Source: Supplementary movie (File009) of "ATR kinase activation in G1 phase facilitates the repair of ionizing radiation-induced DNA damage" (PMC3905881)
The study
The authors use selective, reversible inhibitors and imaging in human cancer cell lines to ask what ATR, a DNA damage signalling kinase, does after ionizing radiation at different cell cycle stages.

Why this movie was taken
To follow ATR and cell cycle stage together in living cells. An asynchronous population of U2OS cells stably expressing GFP-tagged ATR (green) was transduced with a virus encoding Cdt1-RFP (red), a reporter that accumulates in G1 phase and is degraded in early S phase; overlap of the two looks yellow. According to the text, cells were given 10 Gy of radiation and then monitored live for about one day on a Nikon A1 microscope with a 60x objective. Single merged panel, with no clock or scale bar in the frames seen; frame interval and exact start time are not stated. That this particular file shows irradiated rather than control cells is inferred from the text.

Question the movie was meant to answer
How is GFP-ATR distributed in the nucleus over time after irradiation, and how does this relate to the Cdt1-RFP signal of the same cell?

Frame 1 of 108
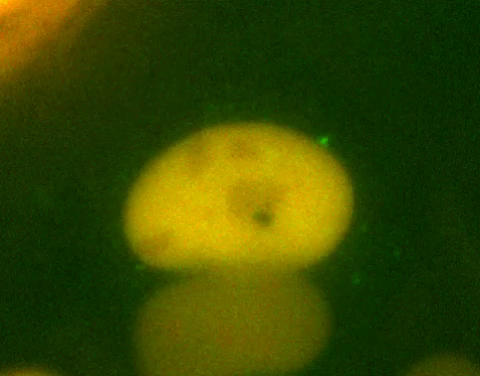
These are human osteosarcoma (U2OS) nuclei carrying GFP-ATR and Cdt1-RFP. ATR, with its partner ATRIP, is known to be recruited by RPA-coated single-stranded DNA, which forms at stalled replication forks and where broken DNA ends are resected. Resection is promoted by CDK activity, so it is strong in S and G2 and limited in G1, when most breaks are rejoined by end joining. ATR would therefore be expected to gather into foci mainly after S phase entry. Cdt1-RFP supplies the timing: it builds up in G1 and is destroyed by ubiquitin-dependent proteolysis as replication begins. The experiment asks whether ATR relocates after radiation, and at which stage.

The central cell appears to be in G1, because its nucleus is rich in Cdt1-RFP. The signal in the GFP channel is spread through the nucleoplasm without distinct foci, so there is no visible sign of ATR concentrating at damage, although small or brief clusters could be missed. Both signals are reduced in patches that are probably nucleoli. The adjoining nucleus carries both more weakly but in nearly the same proportion, so part of the GFP-channel signal may come from the Cdt1 reporter itself, and neither nucleus's ATR level can be read from brightness alone. A few GFP specks lie outside the nucleus and are probably aggregates or vesicles, not repair sites.

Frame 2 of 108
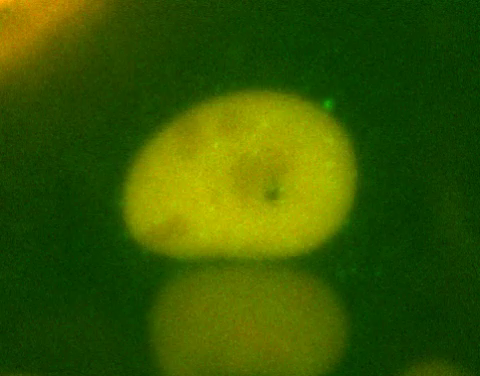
The central cell still looks like a G1 cell with undamaged-looking ATR distribution: GFP-ATR remains dispersed through the nucleoplasm and excluded from the same probable nucleoli, with no clear foci. The few faint bright grains are close to noise. If this cell was irradiated, its breaks have not produced visible ATR clusters, as would fit limited resection in G1, though two frames cannot establish that.

The nucleus has become relatively richer in GFP-ATR than in Cdt1-RFP, which could hint at the start of Cdt1 loss. However, the GFP background rises across the whole field too, so a change in illumination, focus or bleaching is an equally good explanation, and S phase entry cannot be called yet. Cdt1-RFP is still plainly present.

The two neighbouring nuclei have separated slightly, leaving a clearer gap, probably through small cell movements or a focus change. The perinuclear GFP speck keeps its place beside the nucleus, which suggests it belongs to this cell.

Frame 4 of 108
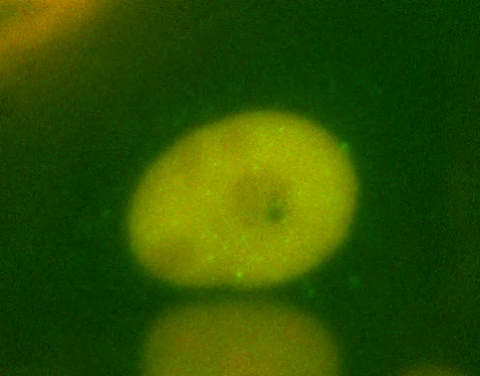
GFP-ATR is beginning to look less uniform: small grains now stand out from the diffuse nucleoplasmic pool, mostly in the part of the nucleus facing its neighbour, and the brightest, near that edge, has persisted since the preceding frame. They could be early clusters where ATR–ATRIP binds RPA-coated single-stranded DNA. They are still few and faint, and most of the ATR remains dispersed. The edge grain also resembles the specks outside the nucleus, so it may be a cytoplasmic particle lying above or below it, and a slight focus change could have revealed others.

Cdt1-RFP is still abundant, but the central nucleus has lost about a fifth of it since the start while the adjoining nucleus has not dimmed. Bleaching would have dimmed both, so this fits early Cdt1 loss, although a focus change could still contribute. If the grains are real foci, they have appeared while most Cdt1 remains, so G1 or the G1/S transition both remain possible. The probable nucleoli still contain less of both proteins.

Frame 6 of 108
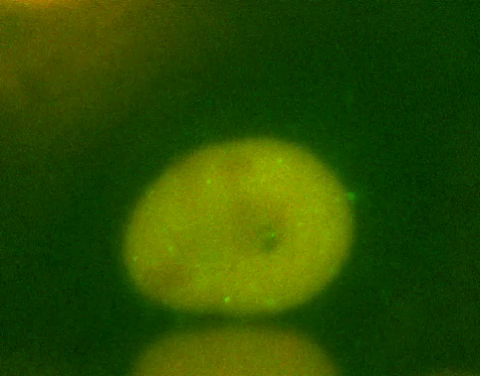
GFP-ATR is still mostly diffuse, but the nucleus now carries a few small clusters that seem to belong to it. The grain near the edge facing the neighbour keeps its place as the nucleus shifts and turns slightly, whereas the GFP speck on the side of the nucleus moves farther than that motion explains. This weakens my earlier suggestion that the edge grain is a cytoplasmic particle, although one stuck to the nuclear surface would behave the same way.

Other grains differ in stability. A few persist, including one in the far half of the nucleus and one beside the darkest part of the central nucleolus-like region, while the group of faint grains toward the neighbour has largely faded or left focus. The number of clusters has therefore not clearly grown, as a spreading resection response would require.

Cdt1-RFP keeps falling, to about two thirds of its starting level, while the adjoining nucleus holds its own. A loss confined to one nucleus argues against bleaching and points to Cdt1 degradation or shut-off in this cell. Enough Cdt1 remains that replication onset cannot be called.

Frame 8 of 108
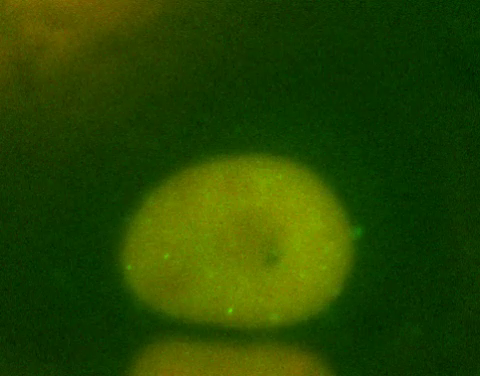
The nucleus still keeps nearly all of its GFP-ATR in the diffuse pool, with no progressive build-up of clusters. The grain near the edge facing the neighbour remains the brightest and moves with the nucleus, as does a weaker one at the nuclear margin. Such lasting association would fit a slowly repaired site, but also an ATR aggregate or a pre-existing nuclear body.

Other grains come and go: one fades from view and then returns near the same place, which suggests movement through the focal plane rather than disassembly and rebuilding. The grains in the far half and beside the nucleolus-like region, which I called persistent, have faded or disappeared, so that description was too strong. Faint grains on another side do not clearly raise the total.

The outside speck travels along the nuclear border much farther than the nucleus shifts, supporting a cytoplasmic particle. Cdt1-RFP continues its steady decline, to about 60% of the starting level, with the neighbour unchanged. The loss is smooth rather than abrupt, so the cell is probably in late G1 or near G1/S, and no single moment marks replication onset.

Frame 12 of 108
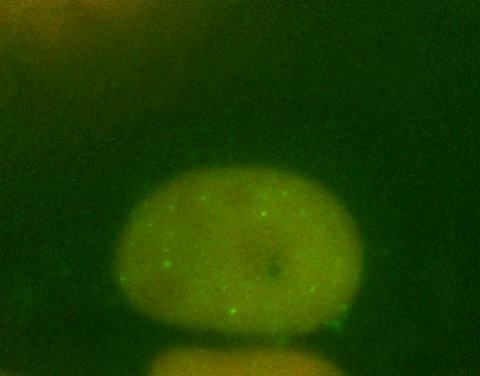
The nucleus is now gathering a little more GFP-ATR into discrete clusters, the first increase that lasts across successive frames. A new focus appears between the nucleolus-like region and the nuclear margin away from the neighbour, brightens and moves with the nucleus. Fainter ones near two other margins also persist, while the old bright grain remains. This fits ATR–ATRIP loading onto RPA-coated single-stranded DNA at resected breaks or troubled forks, though most ATR stays diffuse. My earlier reading of no progressive build-up now needs revising, with the caution that a focus shift or the dimming nucleoplasm could also make foci easier to see.

Cdt1-RFP falls further relative to GFP-ATR here, while the adjoining nucleus keeps a more Cdt1-rich balance. That difference argues against uniform bleaching alone and favours Cdt1 degradation as this cell approaches or enters S phase. Substantial Cdt1 remains, so replication onset is still a guess, and the new foci precede its full loss.

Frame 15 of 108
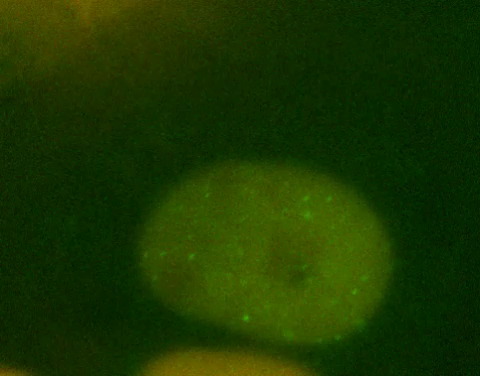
The central cell is losing Cdt1-RFP more clearly now. Its nucleus shifts strongly toward GFP-ATR while the adjoining nucleus stays Cdt1-rich, which strengthens the case for Cdt1 degradation at S phase entry over bleaching or a field-wide dimming. Some Cdt1 remains, so the cell is probably at G1/S or in earliest S phase, when CDK activity begins to permit resection and forks can meet damage.

GFP-ATR keeps a scattered set of small foci as the nucleus moves, but their number dips and recovers between successive frames, so further recruitment is not established. The focus I called new and brightening has become fainter and more diffuse, while a grain beside it has sharpened. This could be ATR exchanging between nearby sites, or the two sites lying at different depths. A small grain persists beside the darkest part of the nucleolus-like region. The long-lived bright focus remains, and most ATR is still diffuse, so no wholesale relocation accompanies the Cdt1 loss so far.

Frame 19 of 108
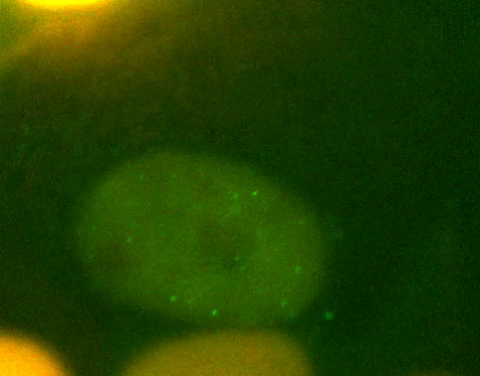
The central cell is now clearing most of its remaining Cdt1-RFP: its nucleus loses reporter steadily across successive frames, down to about a fifth of the starting level, while the cells coming further into view stay strongly Cdt1-rich. Field-wide bleaching cannot easily explain that contrast, so proteolysis at the start of S phase is now the favoured reading. The adjoining cell's Cdt1-RFP does not fall, so it shows no sign of the same transition.

GFP-ATR does not surge into foci alongside this loss; the roughly ten small foci present since earlier are maintained. A faint grain at the margin facing the neighbour sharpens to rival the long-lived bright focus, which persists beside it. In the group away from the neighbour, however, the grains take turns being brightest, and one spreads into a hazy patch. That pattern suits sites moving in depth as the nucleus shifts better than ATR exchanging between them. The grain beside the nucleolus-like region remains. Most ATR is still diffuse, so if S phase has begun, large-scale recruitment must lag behind Cdt1 destruction or need more resection or fork damage.

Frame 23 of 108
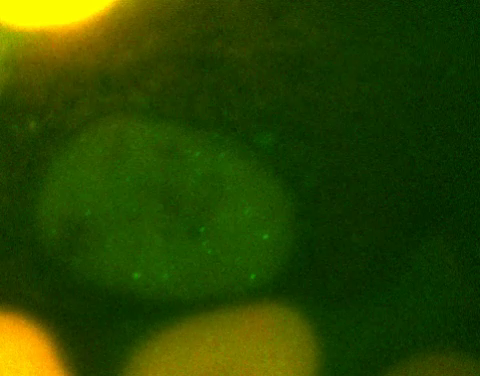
The central cell has now cleared almost all visible Cdt1-RFP, about one eighth of the starting level remaining, while the neighbours stay Cdt1-rich, so replication-coupled proteolysis is the best reading and the cell is probably in early S phase. The decline is gradual, as degradation of a large reporter pool would give. The adjoining cell keeps its reporter undiminished.

GFP-ATR stays mostly diffuse, with small foci changing in place and brightness rather than multiplying further. One of the paired bright grains facing the neighbour fades and the other persists; a grain nearer one end of that margin sharpens late. Beside the nucleolus-like region a grain is joined by a short cluster, while the group away from the neighbour dims. The cluster could mark ATR on RPA-coated DNA at newly resected breaks or stressed forks, but the nucleus migrates away from its neighbour meanwhile, so changing depth may explain the exchange. Cdt1 loss has thus come with a modest set of small foci, about twice the number seen while Cdt1 was high, and no large ATR relocation.

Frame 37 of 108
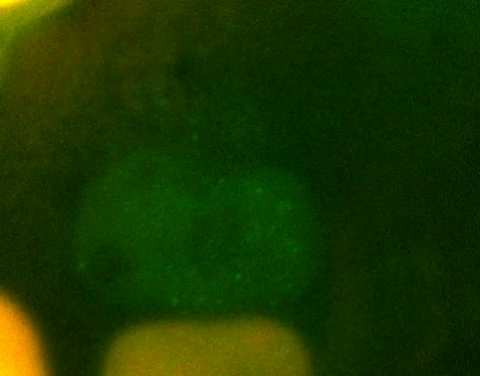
The central cell has finished clearing visible Cdt1-RFP, only about 2% remaining, while its neighbours remain Cdt1-rich. This strengthens the case for proteolysis at S phase entry and puts the cell probably in S phase, when replication forks meeting unrepaired damage could expose RPA-coated DNA.

The diffuse ATR pool does not shrink with Cdt1. The nucleus's GFP-channel signal fell in fixed proportion to Cdt1-RFP and then levelled off once the reporter was gone, so its earlier fading was probably the reporter's own contribution to that channel, and ATR itself stayed about constant.

ATR's focal response declines rather than spreads. Small foci persist in the half of the nucleus away from the end nucleolus-like region, while those in the other half fade, and by now fewer than half of the earlier bright ones remain. They could be ATR at stressed forks or resected breaks being resolved, or sites leaving focus. The long-lived focus facing the neighbour blurs, sharpens again and then weakens, as expected of a site drifting in depth; its fading does not establish completed repair.

The nucleus also becomes indented on the side away from the neighbour, while the neighbour's facing border flattens. Cytoskeletal forces and crowding probably reshape both nuclei, and no sign of mitosis accompanies this change.

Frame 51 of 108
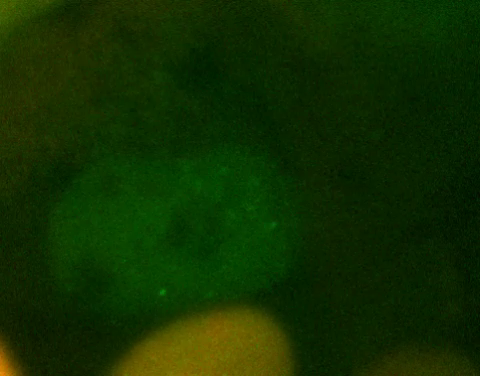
The central cell probably continues through S phase: its nucleus shows no Cdt1-RFP returning, while the neighbour still holds its reporter. Even so, GFP-ATR does not shift wholesale into foci. Small grains stay mainly in the half of the nucleus away from the end nucleolus-like region and dwindle further, leaving only about three bright foci, so no progressive response is building. Most ATR remains diffuse, as expected if RPA-coated DNA is limited or the sites are too small to resolve.

The focus facing the neighbour sharpens again and stays bright as the nucleus drifts, so its earlier weakening was probably a depth change. Having persisted since before Cdt1 loss was complete, it could be slowly repaired damage, but equally an aggregate or nuclear body. A focus at the far margin dims and returns, while the grain beside the end nucleolus-like region fades.

The nuclear indentation becomes shallower as the neighbour's border rounds up, which fits reversible mechanical reshaping rather than preparation for mitosis.

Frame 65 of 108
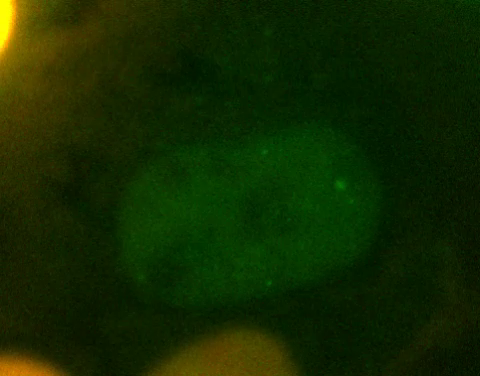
The central cell remains past G1, probably in S or moving toward G2, because its Cdt1-RFP does not return. Its GFP-ATR pattern shifts from many fine grains to fewer, larger foci. In the half away from the end nucleolus-like region, a hazy spot sharpens into a distinct cluster that stays broad and bright while the grains around it fade. ATR–ATRIP may be accumulating where resection has extended RPA-coated DNA, or neighbouring damage sites may be merging, though no fusion is resolved and changing depth could contribute. A broader haze beside the central nucleolus-like region comes and goes, so lasting recruitment there is not yet shown.

The long-lived focus facing the neighbour blurs and drops from view; the small grain left on that margin is a second one, which appeared farther along it. Repair, dispersal or depth could explain the loss. Most ATR stays diffuse.

The nuclear indentation fills out as the nucleus migrates and the neighbour separates, consistent with relieved mechanical constraint.

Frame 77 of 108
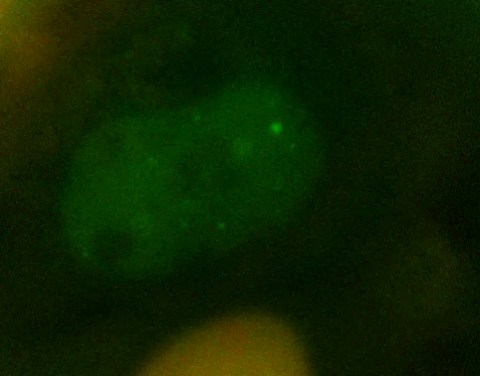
The central cell is concentrating ATR at a few large sites rather than many small ones, probably in late S or G2, as no Cdt1-RFP returns while the neighbour keeps its reporter. The broad cluster away from the end nucleolus-like region persists and becomes brighter and more compact. Its total GFP-ATR signal roughly doubles while the diffuse pool stays level, which a change of focus alone would not give. A second, broad one emerges between it and the central nucleolus-like region, first as faint haze, then distinct, then diffuse again. The haze seen there before was therefore probably this site coming and going.

Growing clusters fit ATR–ATRIP loading onto lengthening RPA-coated DNA as CDK-driven resection proceeds. U2OS cells also maintain telomeres by recombination, and RPA and other repair proteins are known to gather at their clustered telomeres [PMC11368244], so these need not be radiation breaks.

Marginal grains dim and return without multiplying, and most ATR stays diffuse. The nucleus indents again as it migrates, suggesting renewed mechanical load rather than mitosis.

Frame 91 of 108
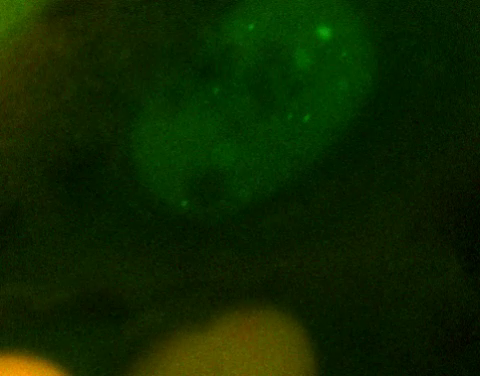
The central cell is holding ATR at a few lasting, enlarged sites, with no Cdt1-RFP returning, so it is probably still in S or G2. The second broad cluster, which came and went before, now stays beside the bright one as the nucleus migrates away from its neighbour, so it is a stable structure. The bright cluster spreads into a disc and tightens again, as a body drifting in depth would, so its size is not a measure of recruitment. A fainter round patch recurs near the end nucleolus-like region. Such large, rounded, long-lived bodies fit heavily resected damage or recombination-associated PML bodies equally well.

Small foci also sharpen near both long margins and by the end nucleolus-like region. Their slightly higher number could reflect new resection or focus, and most ATR remains diffuse.

The neighbour's Cdt1-RFP slips by about a tenth, no more than its earlier swings as it moved in depth, so Cdt1 degradation there is only a possibility. A strongly Cdt1-rich nucleus comes back into view beside it. The central nucleus stays intact and indented, without signs of mitosis.

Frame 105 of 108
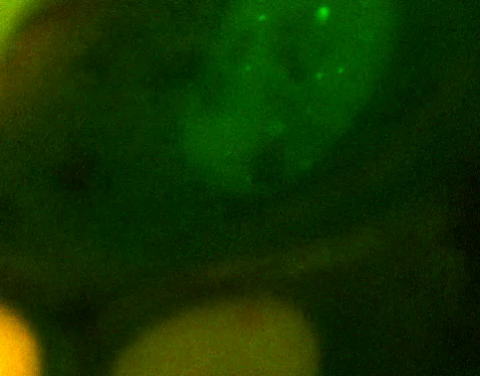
The central cell now appears to bring its two large ATR bodies together. They first become compact, then approach each other and meet as one bright, elongated focus, which stays single while the nucleus migrates. Smaller foci along both margins remain separate, so the nucleus is not simply compressing. Joining would fit coalescence of resected breaks, or clustering of the telomere-associated PML bodies mentioned earlier, but overlap at different depths in a turning nucleus is not excluded. The joined focus carries about as much GFP-ATR as the two bodies together did just before, so its greater brightness needs no new ATR loading.

The round patch near the end nucleolus-like region fades and returns, supporting a lasting body drifting in depth. Most ATR stays diffuse, and no Cdt1-RFP returns or mitosis follows, consistent with continued S or G2, perhaps held by a checkpoint.

The neighbour shifts further toward GFP-ATR while the nucleus beside it stays strongly Cdt1-rich. Its Cdt1-RFP falls only slightly, however, and GFP-channel signal also rises in the central nucleus and across the field, so much of the shift is shared and S phase entry in the neighbour is not shown. Its ATR shows no clear foci.

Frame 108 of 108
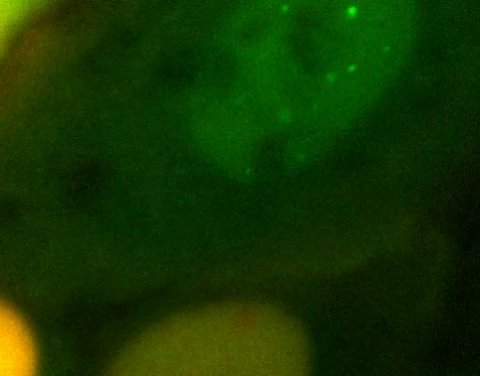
The central cell ends the movie still holding ATR at a few lasting sites, with no Cdt1-RFP returning and no sign of mitosis, so S or G2 remains the best reading. The joined bright body stays single and becomes more compact as the nucleus shifts. That modestly favours true coalescence over chance overlap, though three frames cannot exclude alignment in depth.

Small foci rearrange without clearly multiplying: one near a long margin is lost, another sharpens at the opposite margin, and the pair beside the central nucleolus-like region blurs before one resharpens. Movement in depth explains this as well as ATR turnover. The round patch near the end nucleolus-like region persists, and most ATR stays diffuse.

The neighbour's Cdt1-RFP changes little here, and its ATR remains without clear foci. Across the movie, the larger ATR bodies appear only after Cdt1 loss, as resection or fork damage after G1 would predict. One cell without a control cannot show that radiation caused them.

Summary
ATR, with its partner ATRIP, is known to bind RPA-coated single-stranded DNA at resected breaks and stalled forks. CDK activity promotes resection, so ATR foci are expected mainly after G1. Cdt1-RFP marks G1 and is destroyed as replication begins.

The central cell started rich in Cdt1-RFP with no clear ATR foci (frames 1–2). Its Cdt1-RFP fell steadily from the first frames, to about 60% by frame 8, 12% by frame 23 and 2% by frame 37, and never returned, while neighbours kept theirs, so the cell probably entered S phase. A few small ATR foci appeared while Cdt1-RFP was high (frames 4–8), rose to about ten as it dropped below half (frames 11–23), and dwindled to three or four by frames 35–51. Larger bodies then formed from about frame 59, grew, and apparently joined near frame 98. Most ATR stayed diffuse, and no mitosis was seen.

If the 108 frames span one day, each step is roughly 13 minutes, placing 88% loss of Cdt1-RFP near 5 hours, the first large body near 13 hours and the joining near 22 hours. These times are estimates.

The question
The movie answers this partly. GFP-ATR is mostly diffuse and reduced in probable nucleoli throughout. It lacks clear foci when Cdt1-RFP is highest (frame 1), shows about five small foci while much Cdt1-RFP remains (frames 4–8), about twice as many while it is being lost (frames 11–23), and larger bodies only well afterwards (frames 59–108). Thus ATR foci increase as the cell leaves G1, but small foci are not exclusive to the Cdt1-negative state.

The diffuse ATR level does not follow Cdt1. The nucleus's GFP-channel signal falls in strict proportion to Cdt1-RFP and then levels off, so the reporter probably contributes to that channel, and what remains after allowing for it is constant through the loss. For the same reason the Cdt1-rich neighbours, which show no clear foci, may simply have little GFP-ATR that can be seen.

Only one cell makes the full transition. Focus drifts, and there is no unirradiated control, so radiation cannot be shown as the cause. The paper's other movie shows another cell losing Cdt1-RFP with one lasting ATR focus and a few small ones, so the course in this cell need not be typical.

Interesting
First, two large ATR bodies persist and apparently join (frames 63–108). The first roughly doubles its GFP-ATR before that, and the joined body holds about the sum of the two. They could be clustered resected breaks, or the recombination-associated PML bodies at telomeres known in U2OS. I am confident that they last, less so that they fused, because overlap in depth would also give the sum. Z-stacks with PML, telomere and RPA markers, with and without radiation, would test this.

Second, one small focus appeared while Cdt1-RFP was still high and lasted until about frame 60 (frames 3–59). It might be slowly repaired damage, an aggregate or a pre-existing nuclear body. Its persistence is fairly secure, its identity is not. Imaging before irradiation, photobleaching recovery and 53BP1 co-imaging could separate these.

Third, the central cell loses Cdt1-RFP while neighbours keep it. Cells may differ in G1 timing or in p53–p21 arrest. The difference is clear, the cause is a guess. The decline is already under way when the movie starts, so its trigger is not recorded. Gamma irradiation itself can trigger proteolysis of full-length Cdt1, even in G1 [PMC1913051], but the common reporter fragment (residues 30–120) lacks the PCNA-binding degron this needs [PMC11564245], and which form was used is not stated here. A PCNA replication reporter should confirm S entry, alongside p21 imaging.

